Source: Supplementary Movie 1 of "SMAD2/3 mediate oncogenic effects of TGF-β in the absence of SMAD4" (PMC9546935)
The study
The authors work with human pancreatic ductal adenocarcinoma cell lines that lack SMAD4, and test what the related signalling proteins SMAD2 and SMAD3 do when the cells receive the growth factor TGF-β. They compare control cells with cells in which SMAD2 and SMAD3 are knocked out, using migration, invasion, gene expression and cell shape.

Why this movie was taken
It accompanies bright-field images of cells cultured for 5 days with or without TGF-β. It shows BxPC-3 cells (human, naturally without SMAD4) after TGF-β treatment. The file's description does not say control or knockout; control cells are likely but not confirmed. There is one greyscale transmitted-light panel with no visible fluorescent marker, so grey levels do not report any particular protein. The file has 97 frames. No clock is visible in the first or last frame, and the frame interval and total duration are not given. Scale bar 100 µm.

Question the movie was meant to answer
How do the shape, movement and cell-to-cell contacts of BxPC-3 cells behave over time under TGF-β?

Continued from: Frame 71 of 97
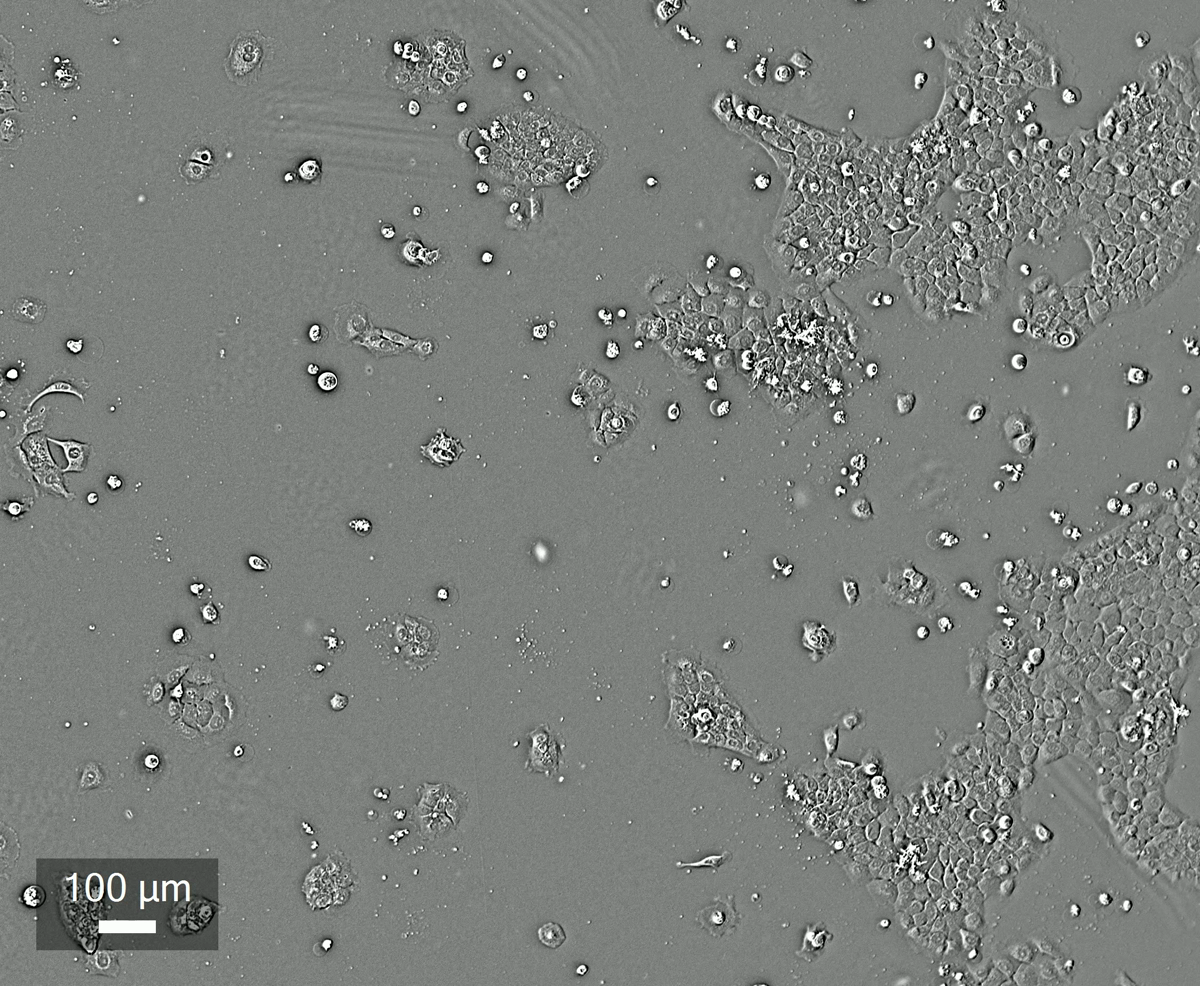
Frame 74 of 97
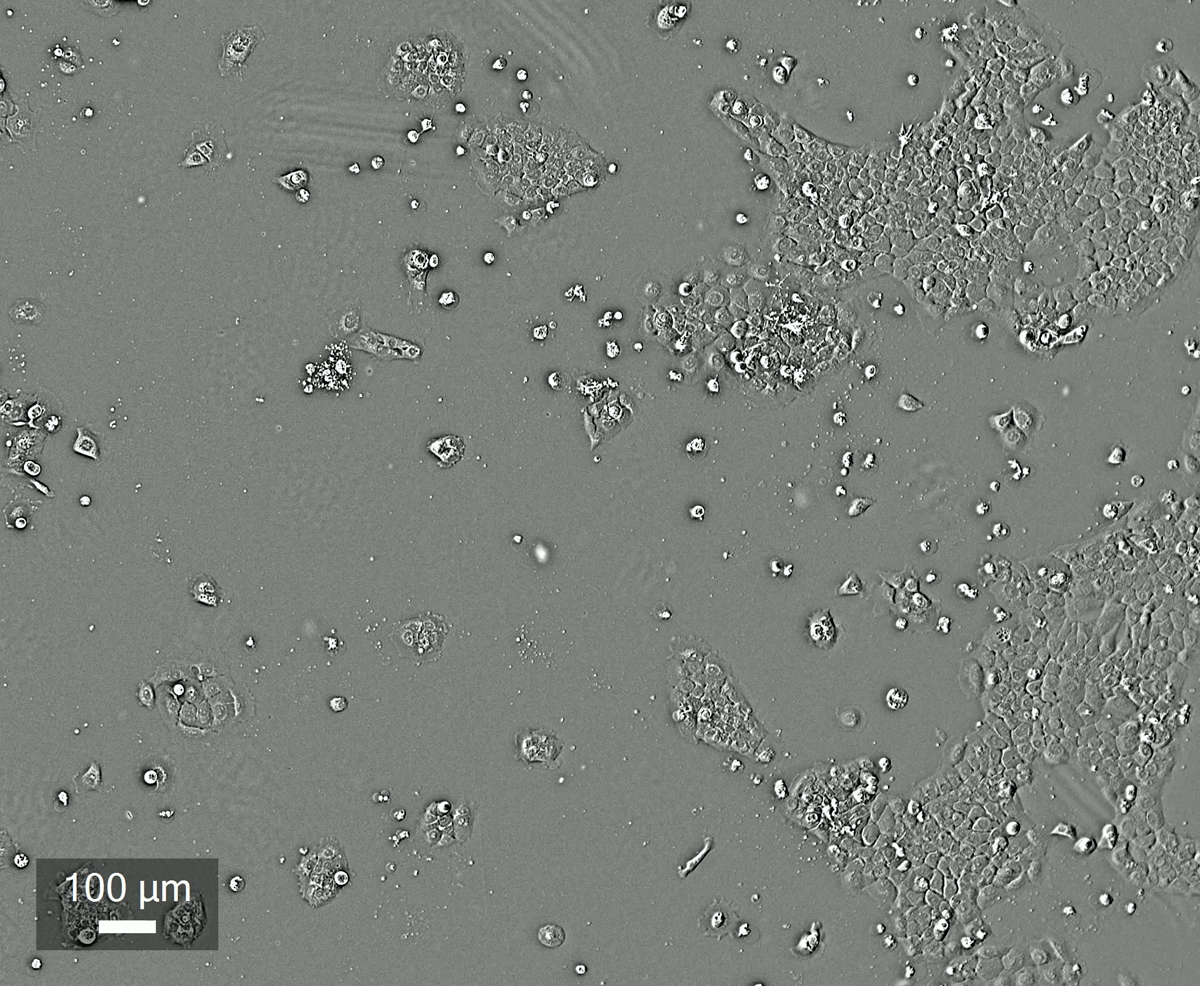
The BxPC-3 population is losing cells by apoptosis in small groups while its large sheets keep closing over gaps. Left of centre, a round refractile cell blebbed, then broke into a loose cloud of small bodies within about two frames, the clearest apoptotic sequence so far. In the small cluster below the central island, the upper part rounded and then fragmented, while the neighbouring cells stayed joined and drew out a pointed tail. Poor attachment or few neighbours may lower survival, but TGF-β toxicity cannot be excluded without a control.

In the upper-right sheet, the internal hole is sealed, with packed cells where it lay. The bay beside the returned wedge is now fully ringed by cells and shrinking as its margins move inward; the lobe below it contracted into a refractile clump. The bridge to the central island persists, supporting real adhesion. The upper-left island took in stray cells along its lower edge.

At the far left, the crescent and arched cells contracted into a tighter group, and one cell left as a spindle, then became diamond-shaped, so elongation again proved transient.

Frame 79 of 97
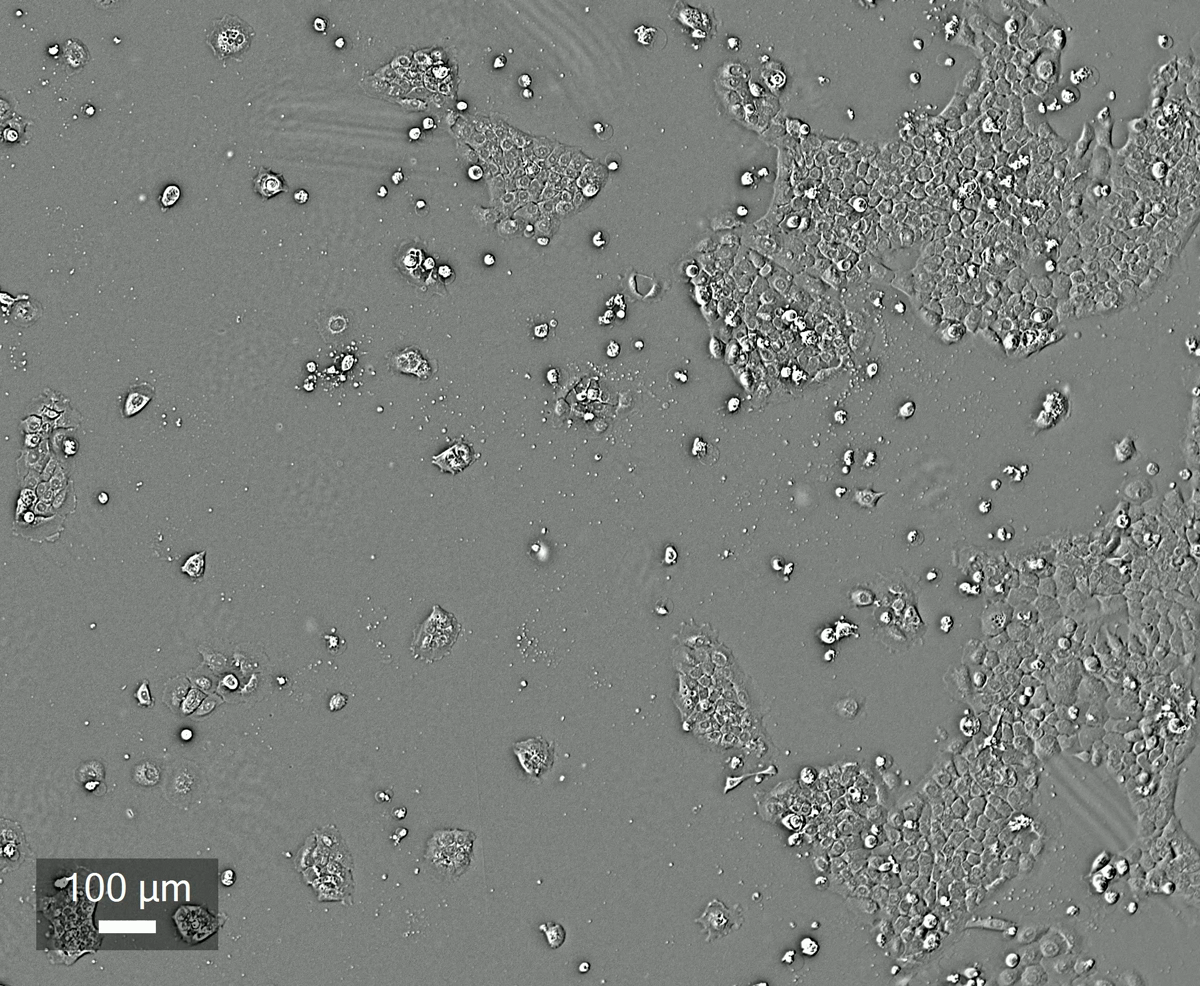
The BxPC-3 sheets are consolidating: the upper-right sheet closes its bay within about two frames, leaving packed polygonal cells where the gap had been. The refractile lobe below it flattens back into a pointed margin, so the contraction I described was at least partly reversible. The central island draws in its outer lobe and turns its narrow bridge to this sheet into a broad join, probably as cortical tension and crawling bring cells together and new junctions spread along the contact. The sheet's outer arm shortens into a rounded cluster on a narrow neck.

Smaller groups diverge. The far-left cells assemble into a cohesive strip, while a rosette at lower left opens into loosely linked cells. A three-cell group between the right-hand sheets flattens, then abruptly becomes refractile; contraction, detachment or early death could each explain that. Near the top, a disc-shaped island becomes a wedge reaching toward its neighbour, though a junction is not evident. Cohesion still dominates, with TGF-β's contribution untested.

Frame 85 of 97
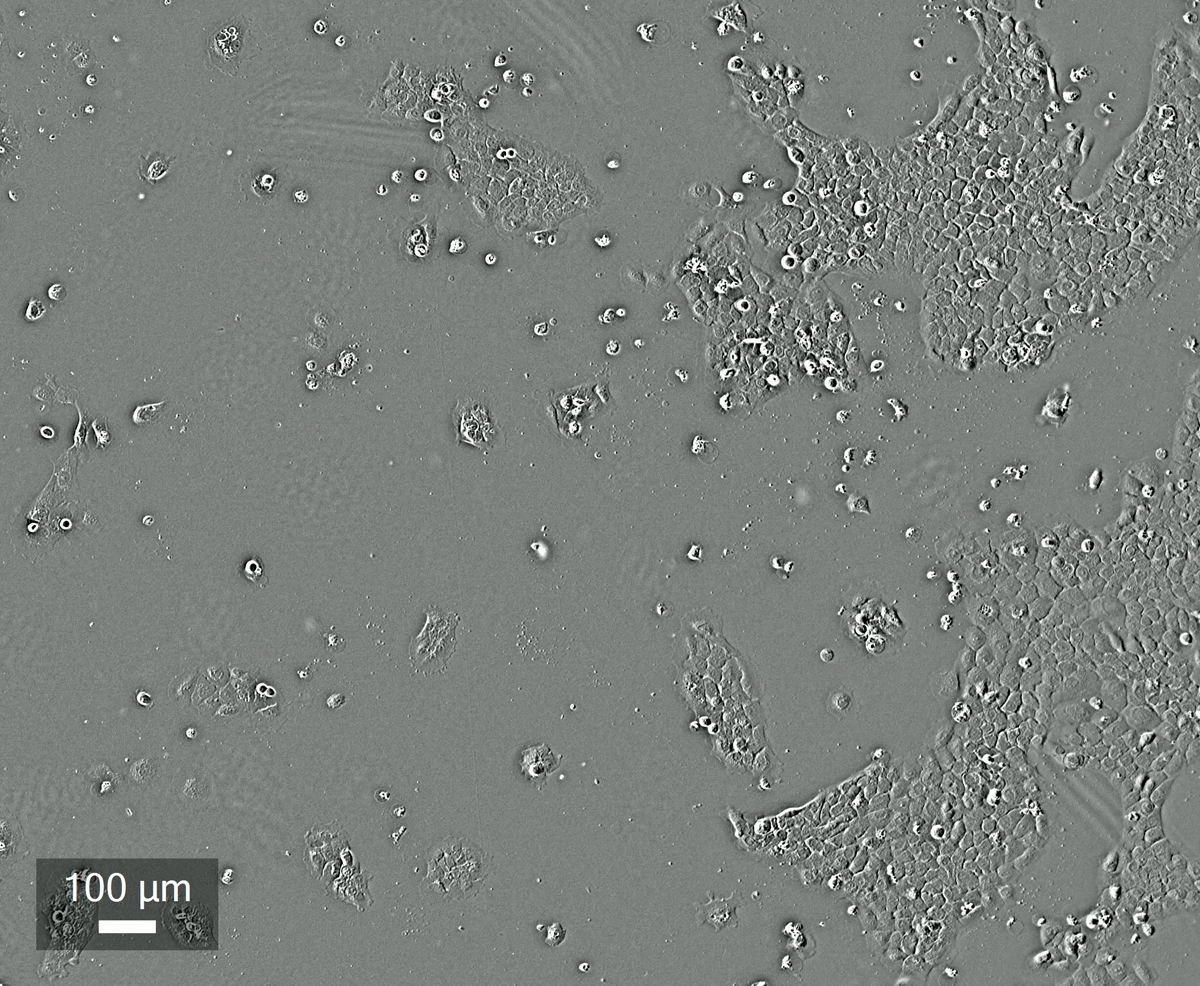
The BxPC-3 cells keep joining in small groups, while tension and pulling reshape the margins of the large sheets. Left of the central island, two small groups approach, touch by mid-interval and become one compact cluster within about a frame. Between the right-hand sheets, the refractile three-cell group gathers with the clump beside it, so its change looks more like contraction and aggregation than immediate death. Near the top, the wedge now appears continuous with its neighbour, making a junction likely.

The lower sheet draws out a pointed corner, whose ragged upper margin becomes nearly straight late on, probably as actomyosin tension runs between anchored edge cells. Conversely, the notch beside the central island deepens, so the broad join I described is narrowing, although the sheet remains linked.

The far-left strip fails quickly: crescent-shaped cells peel off late, then thin tethers stretch across the breaking group, suggesting traction outpulls its contacts. This is local scattering; TGF-β's role remains untested.

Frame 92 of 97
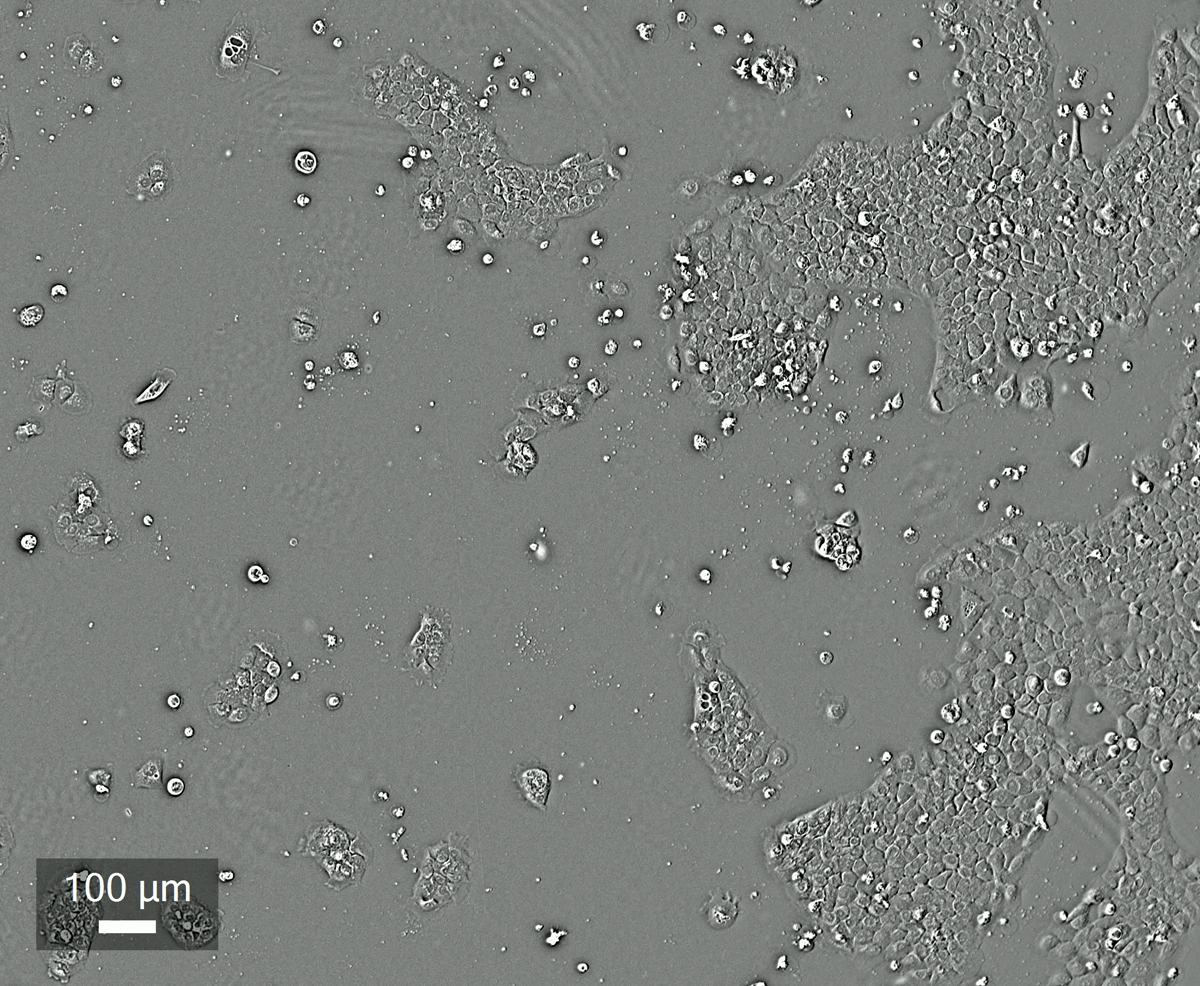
The BxPC-3 sheets are converting thin, strained links into either clean breaks or broad joins. The upper-right sheet's outer arm broke away within about one frame and contracted into a refractile cluster, after which the pointed margin it left smoothed out, as released tension would predict. The join to the central island, which I described as narrowing, instead widened as cells filled its outer side, leaving a smooth concave bay opposite. The lower sheet also blunted its pointed corner, so that protrusion was transient.

Detached groups remain motile and adhesive. One flattened onto the upper-right sheet's lower edge by mid-interval. The clump between the sheets travelled over 100 µm, mostly late, and met a lone cell, which argues against it being dead. Two clusters left of the central island linked into a chain.

At the far left, the tethers gave way, leaving a rosette, a few-cell patch and a spindle. Scattering is still local, and TGF-β's role is untested.

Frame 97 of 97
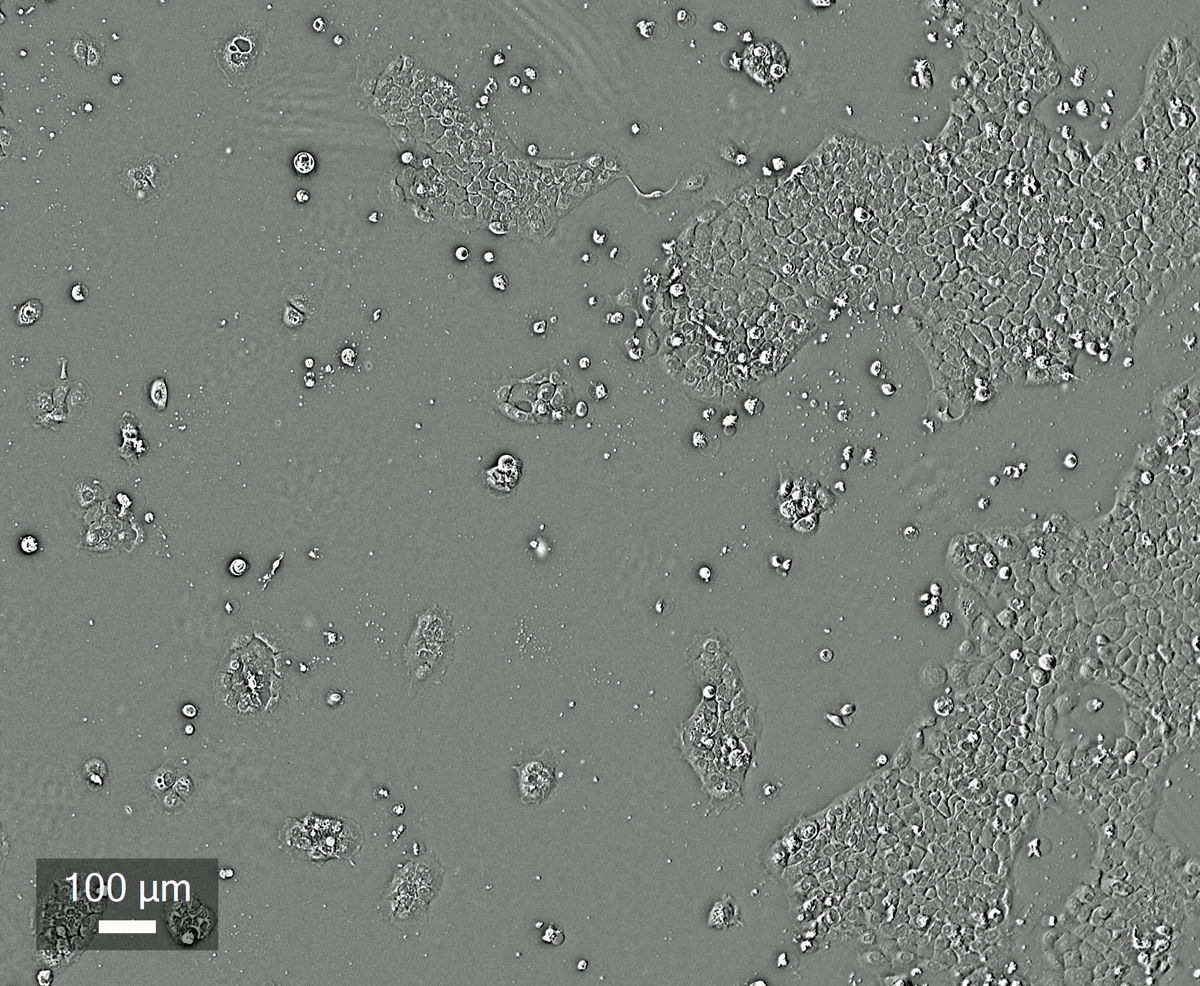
The BxPC-3 sheets end the movie cohesive but with mobile margins. The central island's join to the upper-right sheet keeps widening: its inner edge changes from a concave curve to a nearly straight slope, opening the bay, while large rounded cells at the sheet's lower rim settle into the mosaic. Probably tension straightens this edge as new junctions spread. At lower right, the trailing arm draws closer to the lower sheet and narrows the notch.

Individual behaviour persists. Late on, an elongated cell moves out from the upper-left island on a thin tether over 100 µm long, toward the central island; this may be a retraction fibre or a stretched trailing cell body. The chain left of the central island splits in the last frame, so its link was brief. At far left, a lone spindle becomes oval.

Overall, this movie shows reversible local scattering within cohesive, fusing sheets, not lasting mesenchymal conversion. Whether TGF-β or SMAD2/3 shapes this needs untreated and knockout comparisons.

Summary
BxPC-3 cells balance cell-cell adhesion against traction and margin tension, so their islands fuse, stretch, shed cells and take them back. At frame 1 they form packed islands, small rosettes and scattered single cells. By frame 13 islands round up, one losing about 30% of its footprint; from frames 25 to 45 they merge while cells and short chains break off. Shed groups often rejoin: loose cells return to the central island by frame 49, and a rosette lost at frame 50 is back on its sheet by frame 64. Inside the upper-right sheet, a hole opens beside a fresh seam from about frame 47, peaks near 6,000 µm² at frames 57 to 59 and is sealed by frame 72; a separate bay beside the returned rosette is enclosed by frame 72 and closes by about frame 76. Division (clearest by frame 71) and apoptosis-like fragmentation (by frame 74) run alongside. By frame 97 the central island has joined the upper-right sheet, and cells cover about twice their starting area; packed polygonal sheets dominate the right side, while the left remains sparse. Spreading, division and migration from outside the view could all contribute. Times are frame numbers because the interval is unknown.

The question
Partly answered. Under TGF-β, most BxPC-3 cells stay polygonal and joined in sheets whose margins move continually; contacts form, stretch, break and re-form. Shedding is often collective (frames 42, 50, 86), and rejoining is visible by frames 49 and 64. This fits the file's own description, a collective migration phenotype. Spindle shapes appear mainly in single cells and small groups, often transiently (frames 64 to 68), although an elongated, tethered cell remains at frame 97. I see no population-wide or lasting mesenchymal conversion, but shape alone cannot exclude a partial one; another study reports spindle-shaped BxPC-3 cells with reduced E-cadherin after 72 h of TGF-β1 (PMC3337240). The companion Capan-1 movie, also TGF-β-treated and so not a control, shows islands that spread and later thin into strands, so the outcome differs between lines. Without untreated and knockout movies, a confirmed genotype or a time scale, TGF-β's effect and any role of SMAD2/3 remain unresolved.

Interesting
First, clusters break at narrow necks yet stay intact and can re-adhere (frames 50 to 64). This could let tumour cells move as groups while keeping their junctions. I am confident of the behaviour, not of its mechanism. Imaging labelled E-cadherin with traction forces, with and without blocking E-cadherin, would test it.

Second, whole small groups visibly fragment (frames 51, 74), perhaps because few neighbours or weak attachment lower survival. Confidence is low: refractile material is not scarcer on the crowded right side, where it becomes at least as dense per covered area, though debris drifts and settles on sheets. A live caspase reporter across controlled colony sizes, with and without TGF-β, would test it.

Third, the hole in the upper-right sheet opens beside a seam fused only a few frames before, after two flat cells there round up, and later closes mainly from one side as broad cells advance. Young junctions may fail when a neighbour rounds, and crawling may then outweigh contraction of a rim cable. The sequence is clear; the cause is a guess. Labelled E-cadherin, actin and myosin, laser cuts of the margin, and Rac or ROCK inhibition could separate these.

